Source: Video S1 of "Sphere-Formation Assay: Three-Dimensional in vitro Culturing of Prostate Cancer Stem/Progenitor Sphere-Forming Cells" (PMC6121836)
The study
The authors describe a three-dimensional culture assay for studying stem/progenitor cells from mouse prostate tissue and from human and mouse prostate cancer cell lines. Dissociated cells are mixed with Matrigel, a semisolid matrix (1:1 in the protocol), as an alternative to suspension culture.

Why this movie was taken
To follow individual embedded cells over time. The cells are a single-cell suspension from wild-type (wt) mouse prostate (the main text calls them wt murine prostate cancer cells). No drug treatment or fluorescent marker is mentioned; the image is greyscale transmitted light, one panel, with a round illuminated field. Olympus Viva View FL incubator microscope, 40x objective. The caption says hourly capture over 100 h, but the printed day and clock run from Fri 16:29 to Sat 15:29 in the usable frames, about 23 h if these are consecutive days; the true frame interval is therefore unsure. No scale bar is visible.

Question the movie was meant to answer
What does each embedded cell do over time, in position, size, shape and number, and how do neighbouring cells or their progeny behave relative to one another?

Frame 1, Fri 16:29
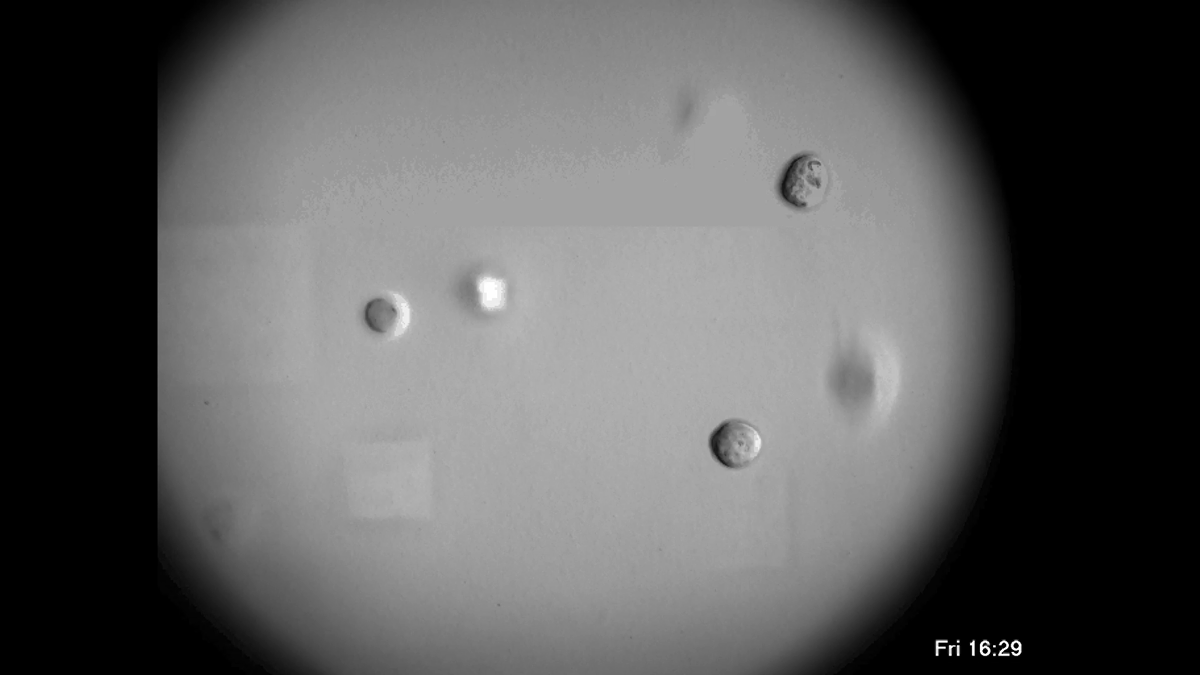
Single prostate cells sit suspended in Matrigel, separated from one another and not yet organised into any tissue. In the intact gland, basal and luminal epithelial cells are held together by cadherin junctions and anchored through integrins to a basement membrane. Dissociation breaks those attachments, and the cortical actomyosin then pulls each cell into a sphere. Matrigel, rich in laminin and collagen IV, gives integrins something to bind again. In other prostate cultures, a minority of progenitor-like cells survive this and divide into spheroids, while many others stay single or die.

The movie asks whether each cell here rests, moves, divides or dies, and whether any cluster comes from one founder or from cells that met, which matters when spheres are counted as clones.

At this moment the two sharpest cells are rounded, with smooth outlines and no visible protrusions, several cell diameters apart. One has evenly granular cytoplasm; the other, slightly oval, holds coarse dark inclusions, possibly vacuoles or an early sign of stress. A smaller, smoother body lies on the far side, and the blurred ones are probably cells or debris at other depths in the gel. Without markers, neither lineage nor stemness can be read, and one frame cannot establish viability.

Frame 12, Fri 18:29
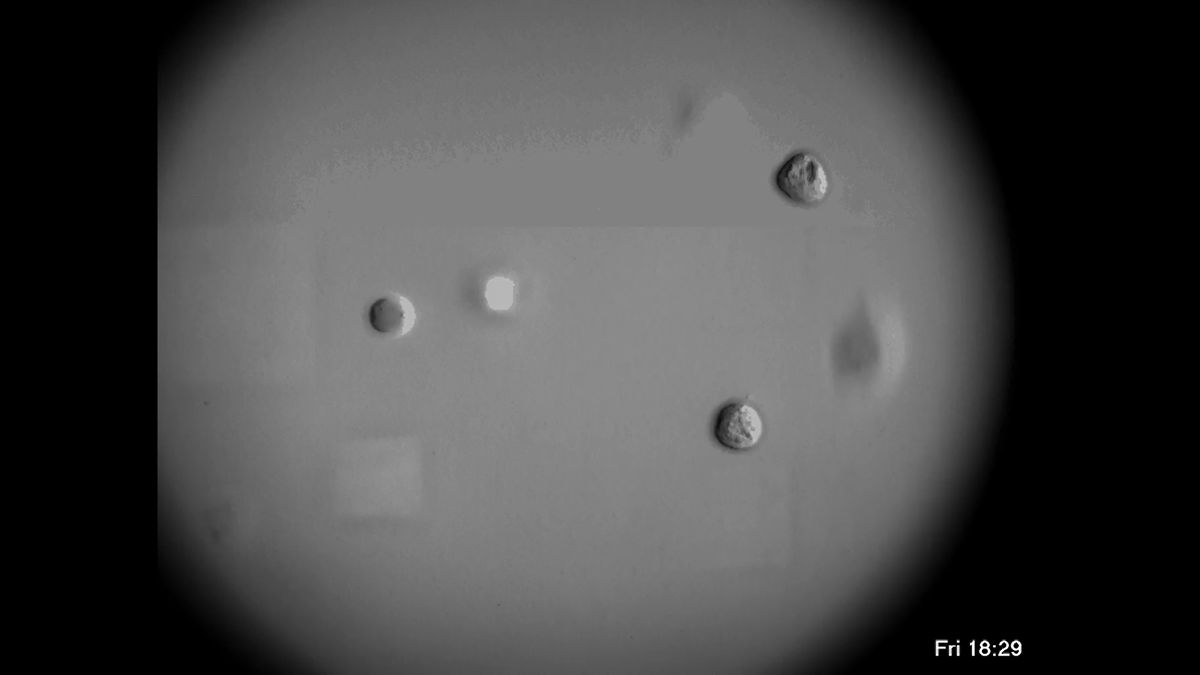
Two of the embedded cells are now actively engaging the gel. The blurred cell nearest the granular one stretches into a spindle, with a long thin process at one pole and a shorter tail at the other. Between 17:59 and 18:29 the tail disappears and the body shifts toward the long process. This fits a migration cycle in which, probably, actin extends the front, integrins grip the matrix, and myosin contraction pulls in a released rear. It corrects my "cells or debris" for this one: it is a living, motile cell, and its process was already faintly present at the start.

The granular cell shifts about a third of its diameter in the same direction. By 17:59 it bears a fine projection on that side, possibly a filopodium probing for adhesion, and its contents look coarser.

The cell with inclusions stays in place while they rearrange, so its interior is dynamic, though that does not settle its health. The small smooth body shows only a slight shift shared with its bright neighbour, consistent with drift. No cell divides or makes contact.

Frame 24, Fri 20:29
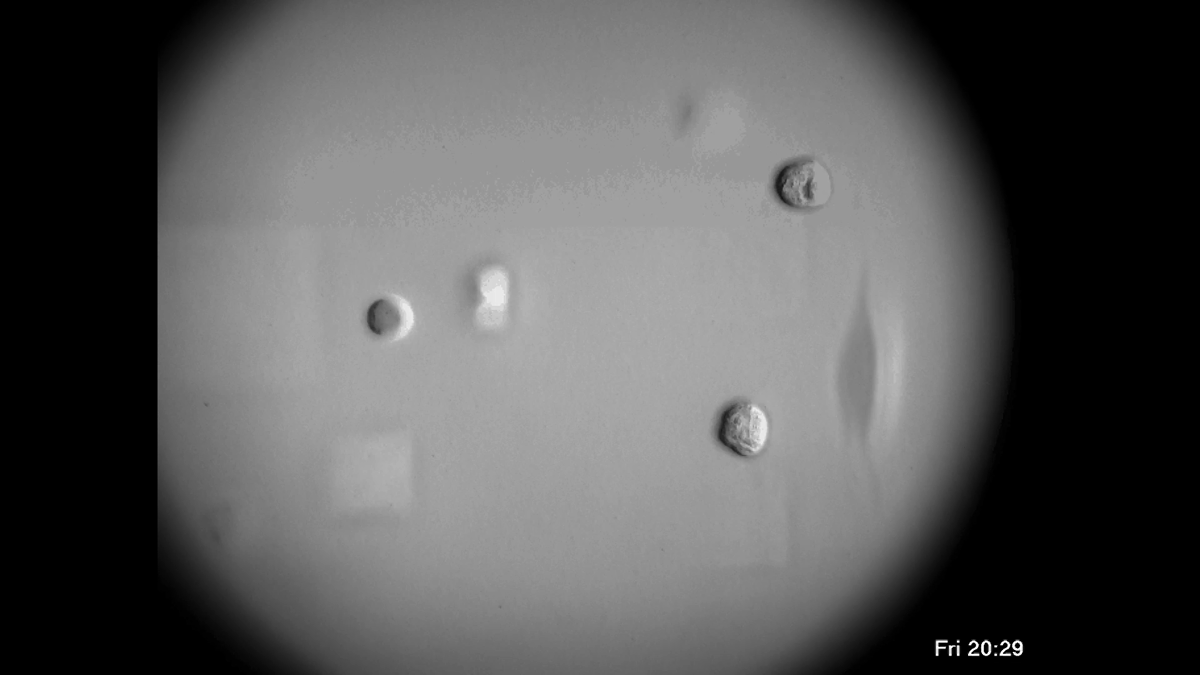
The spindle cell is remodelling its grip on the gel rather than travelling. It contracts into a compact, irregular body by 18:59, re-extends by 19:29, and by 20:29 is a slender bipolar spindle with a long process at each pole. Its body ends near where it began, slightly back from its earlier advance, so I read too much direction into that shift. Opposed adhesions probably now hold it under balanced tension.

The granular cell is also exploring. Its fine projection appears on a different side at 18:59, is back at 19:29 and is then no longer visible, as expected of short-lived protrusions that fail to anchor. Its outline becomes slightly angular.

The bright body beside the small smooth one becomes two-lobed by 19:59 and about half again as long by 20:29, while narrowing slightly. This could be a division, but it is out of focus, so elongation, blebbing or an overlapping cell remains possible.

The cell with inclusions keeps churning in place: an elongated dark compartment, prominent at 18:29, tilts and shifts within it and is still there at 20:29. The side that looks empty is flattened in the image to the grey of the gel, so it is not evidence of organelle-free cytoplasm. The small smooth body stays round.

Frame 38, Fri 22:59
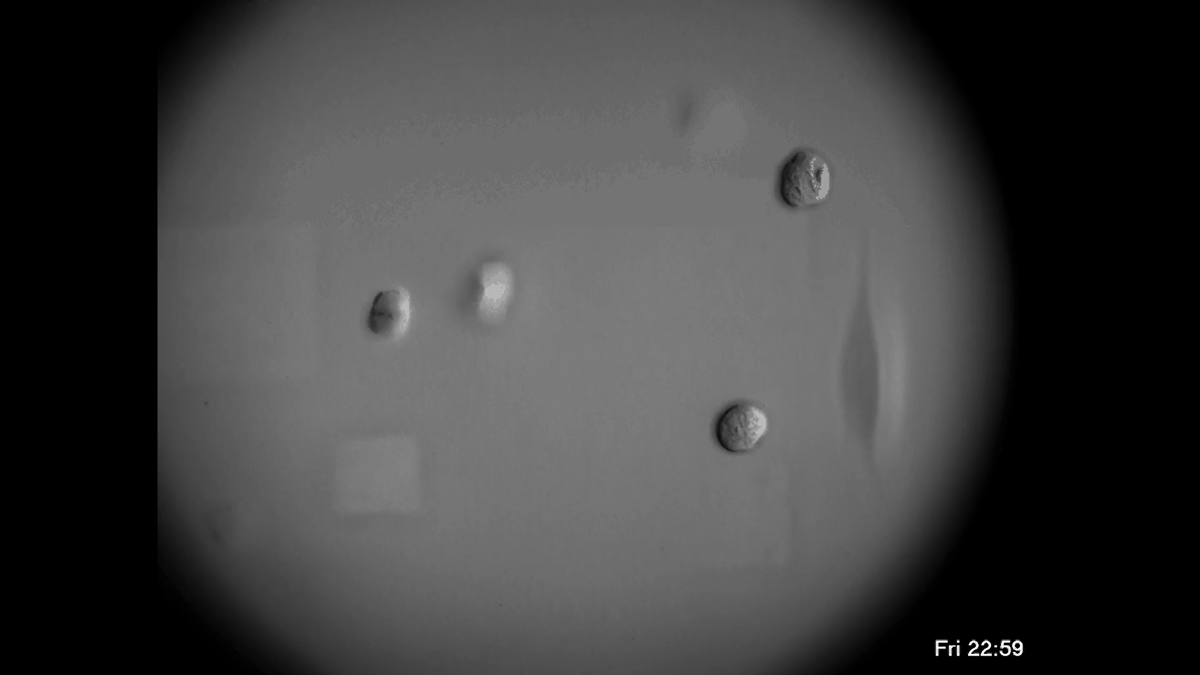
Two cells are deforming strongly and then recovering, which points to an active cortex rather than irreversible collapse. By 21:29 the cell with inclusions becomes lobed and the granular cell pushes out a broad bulge; both are compact again by 22:29, with the granular cell nearly spherical and finer in texture. Probably myosin-driven pressure pushes membrane out where the cortex is weak, and actin then reassembles there and draws it back. Apoptotic blebbing would normally end in fragmentation, which neither cell shows.

The spindle cell stretches further while its centre stays put. Its tapered pole toward the inclusion-bearing cell reaches out by roughly two-thirds of a round-cell diameter by 22:29, the other pole lengthens a little, and part of the gain is drawn back by 22:59. This fits protrusion against two anchored ends rather than travel.

The small smooth body, round until now, changes between 22:29 and 22:59: it elongates and a dark line crosses its middle. That makes it very probably a living cell, perhaps in cytokinesis, but a fold could look similar and two separate daughters are not yet resolved.

Its bright neighbour shortens by about a fifth at 20:59 before lengthening again, which weakens my division reading.

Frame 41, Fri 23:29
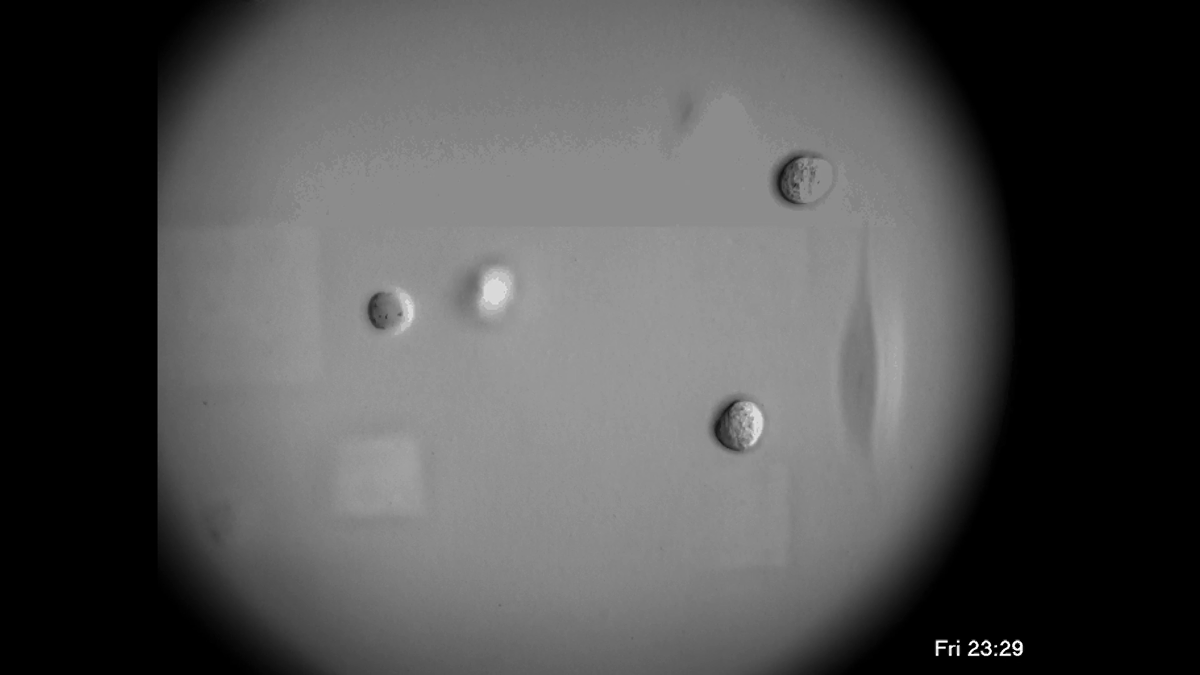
The small smooth cell has not divided: it rounds back into a single body within half an hour, and the dark line across its middle is replaced by a few separate dark spots. This corrects my suggestion of cytokinesis. A furrow that regressed remains possible, but a transient contraction or fold of the cortex explains the recovery more simply. The deformation and recovery still favour a living cell.

Its out-of-focus neighbour shortens slightly and shows one body, which further weakens the division reading. Its extra brightness partly reflects a brighter field overall.

The cell with inclusions smooths its outline, so its cortex has probably evened out its tension. Its blank side matches the grey of the surrounding gel because the image is flattened there, so the spread of granules across the cell cannot be judged. The granular cell becomes slightly asymmetric and coarser inside but stays in place. The spindle cell holds its bipolar stretch with almost no displacement, consistent with continued anchorage at both ends. Cell number and separation are unchanged.

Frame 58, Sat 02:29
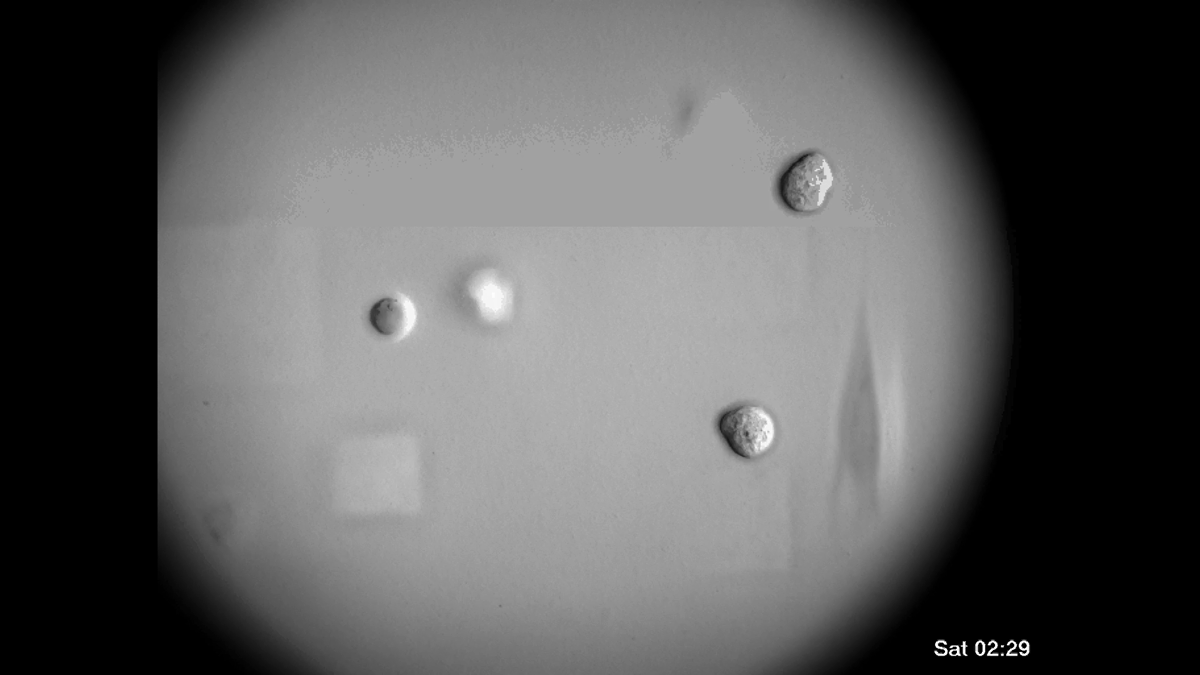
The spindle cell is breaking its balanced stretch and becoming polarised. Its pole away from the inclusion-bearing cell broadens after 00:59 and forks into two processes by 01:59, while the opposite pole becomes a long, thinning taper. The widest part of the body moves toward the fork. Probably actin-driven protrusions are testing two adhesion sites in the gel, with the taper becoming the rear; the fork could still resolve into one arm or retract, so directed migration is not yet established.

The granular cell elongates obliquely around 00:59, then rounds out and has a blunt bulge facing away from the spindle cell by 02:29. A small dark pit, clear inside it at 01:59 and 02:29, may be a young vacuole. Its small displacement toward that neighbour is partly shared drift, so I see no clear attraction.

The inclusion-bearing cell loses the elongated dark compartment still visible at 23:59 by 00:29, comes to a blunt point at 01:59 and is taller and angular at 02:29. Vacuole shrinkage or rotation out of view could explain the first change, and uneven cortical contraction the others. The small smooth cell stays round. No division or contact is evident.

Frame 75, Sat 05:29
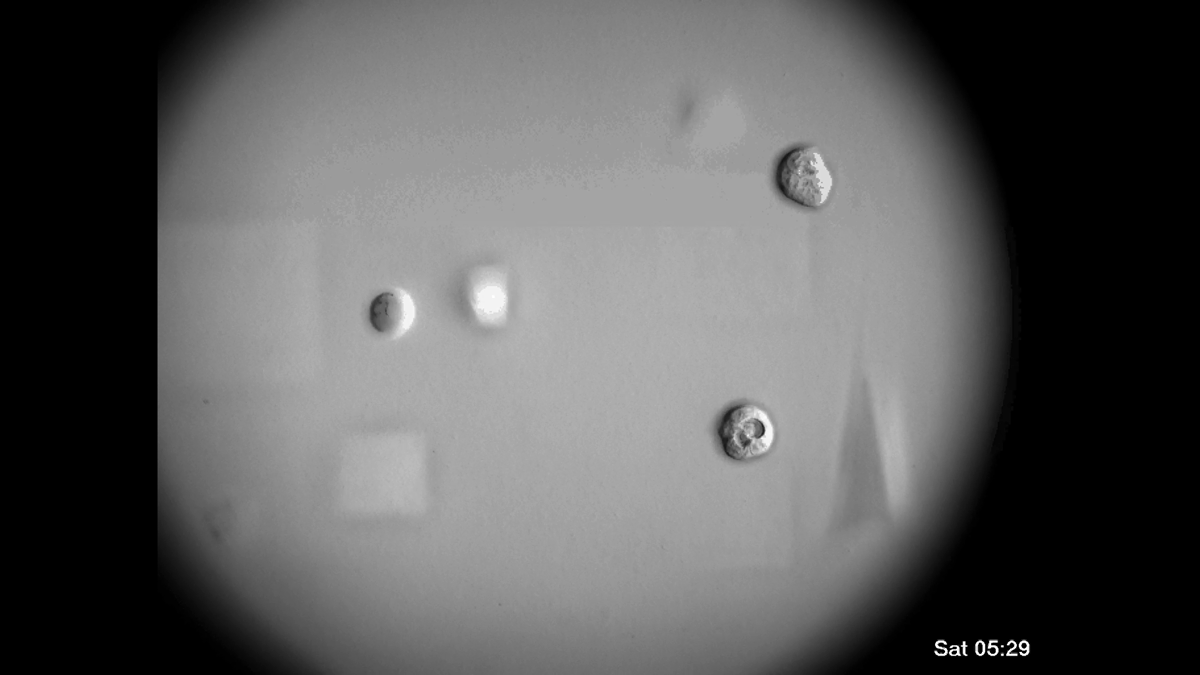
The spindle cell consolidates its polarity: instead of choosing one arm of the fork, it fills the gap between them, becoming a wedge with a broad edge spanning both former tips by 04:29. Its opposite taper shortens by a little over one round-cell diameter, while the broad edge gains little ground. Probably a lamella-like front holds the gel while myosin pulls in the rear, so this is mainly shortening toward a front, not yet sustained travel.

The granular cell still carries its blunt bulge at 02:59, then rounds up and develops sharply bounded compartments. Two dark pits stand out at 03:29, one clearly larger; a large compartment is prominent from 04:29, and by 05:29 a second, angular one adjoins it. This suggests vacuoles, perhaps from fused macropinosomes or swollen endolysosomes; a nucleus coming into focus is an alternative for the larger one. They could signal stress, but the cell stays intact.

The inclusion-bearing cell pinches into two lobes at 02:59, yet is one body again by 03:29, so this is cortical contraction or a failed furrow, not completed division. The small smooth cell stays round, and no cells meet.

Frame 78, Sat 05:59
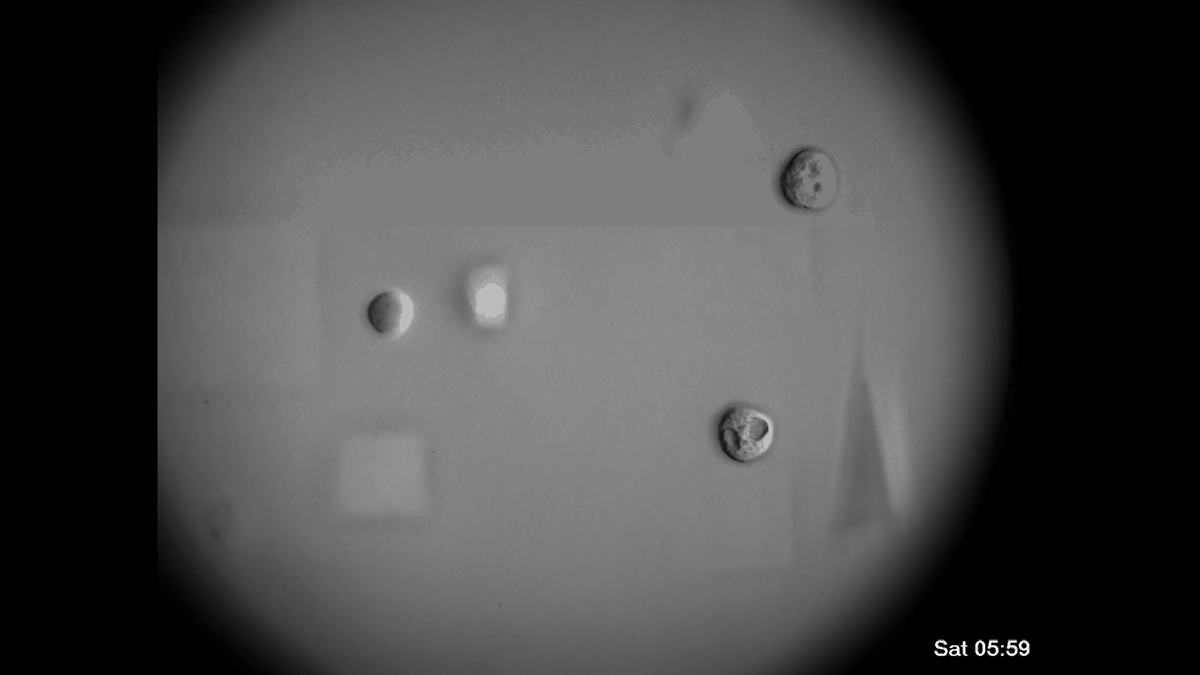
The granular cell separates its two compartments. The large one widens from round to oval or teardrop-shaped, and the second, which adjoined it half an hour ago, now lies near the opposite edge. Two separate bounded spaces fit vacuoles better than my alternative of a single nucleus coming into focus, although a binucleate cell is not excluded. Probably macropinosomes or endolysosomes are being carried apart by cytoplasmic flow while they still swell. This can be adaptive or an early sign of stress. The cell's smooth, rounder outline argues against rupture or fragmentation so far.

The inclusion-bearing cell also loses its angular outline and rounds up, with a few discrete dark spots inside, so its cortex has probably relaxed from the earlier uneven contraction. One side of it is flattened in the image to the grey of the gel, so nothing can be said about organelles there.

The spindle cell keeps its wedge with almost no advance or further rear shortening, so its polarised grip holds without sustained travel. No cell divides or meets another.

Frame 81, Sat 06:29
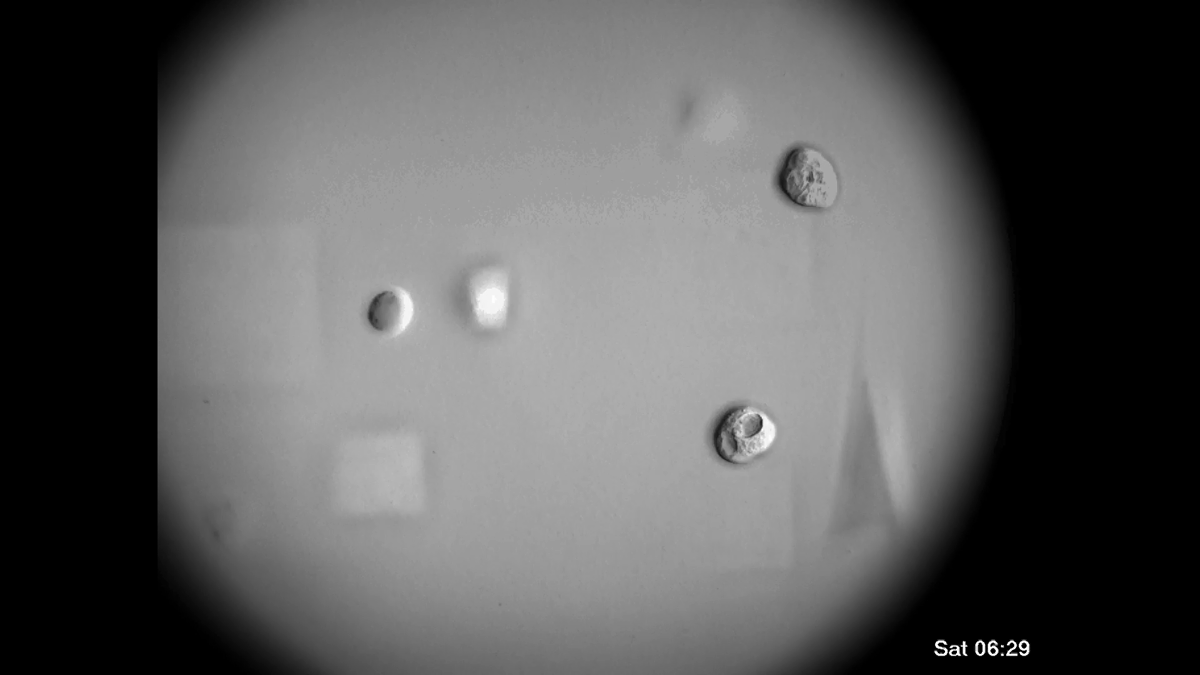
The granular cell keeps both compartments but rearranges them as its cortex deforms. The larger one changes from a teardrop pressed against the side facing the spindle cell to a smoother oval set further inside. The smaller one stays near the opposite edge. Neither clearly enlarges, so this is repositioning rather than the continued swelling I inferred. A smooth, granule-poor bulge now occupies the side facing the spindle cell and widens the cell by about a tenth. Probably cortical tension has weakened there, letting cytoplasm push outward and relieving pressure on the vacuole. The brighter field exaggerates the bulge's smoothness, but the outline itself has changed.

The inclusion-bearing cell becomes angular again, flattened along one edge. The relaxation I described was therefore brief, and its actomyosin cortex probably still cycles between uneven contraction and rounding.

The spindle cell holds its wedge without advancing, and the small smooth cell stays round. No cell divides or makes contact.

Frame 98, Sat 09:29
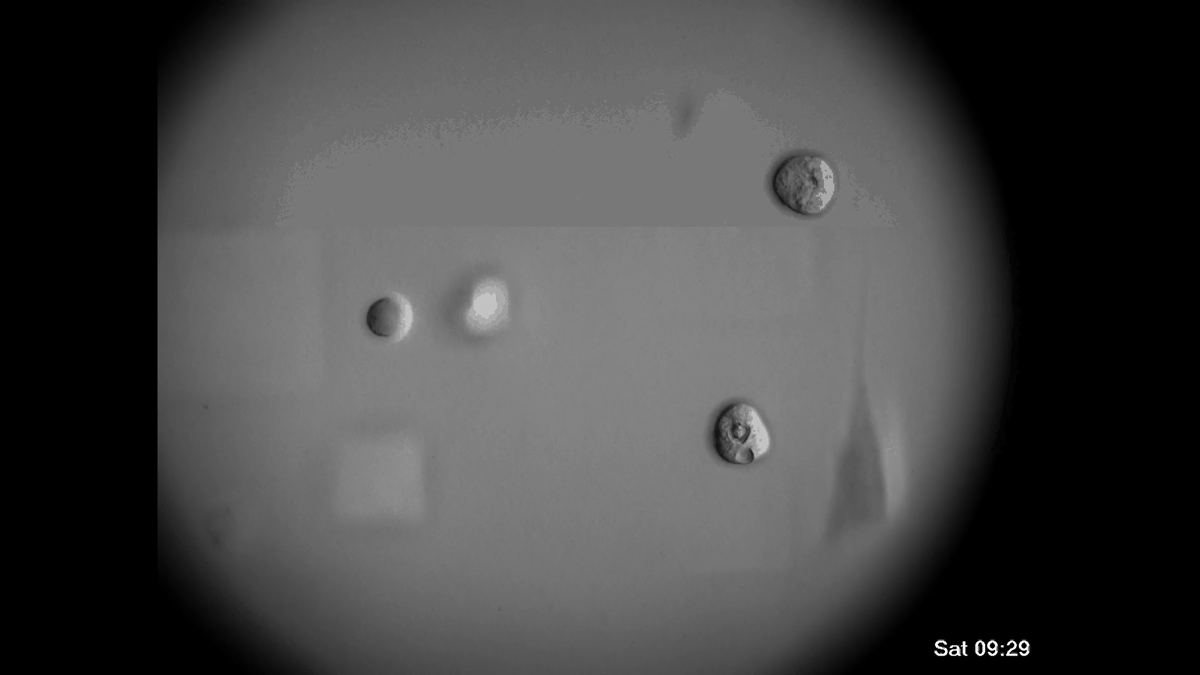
The granular cell is dismantling and redistributing its vacuoles. By 07:29–07:59 the large compartment sits beside two smaller ones; it then becomes indistinct by 08:59, leaving a small central ring-like profile and another compartment at the edge by 09:29. The large vacuole has probably shrunk, split or emptied through membrane fusion, although moving out of focus is possible. Its loss without rupture favours dynamic membrane traffic over steady, terminal swelling. The cell again has a smooth bulge facing the spindle cell, probably a cortical bleb.

The spindle cell contracts and partly recovers. By 07:59 its body draws into a compact mass behind the broad edge, leaving a lone thread at the rear. At 08:29 the corner farther from the granular cell is gone, so its flank curves into the sharpened nearer corner; the edge is rebuilt by 08:59 and is still about a fifth narrower at 09:29. Myosin contraction probably released that adhesion before actin rebuilt the edge. My earlier reading that it had not chosen an arm was premature, as one is now weakly favoured. Probable rear attachment through the thread still limits travel.

The inclusion-bearing cell cycles from angular to rounded again, and the small smooth cell stays round. No division or contact is seen.

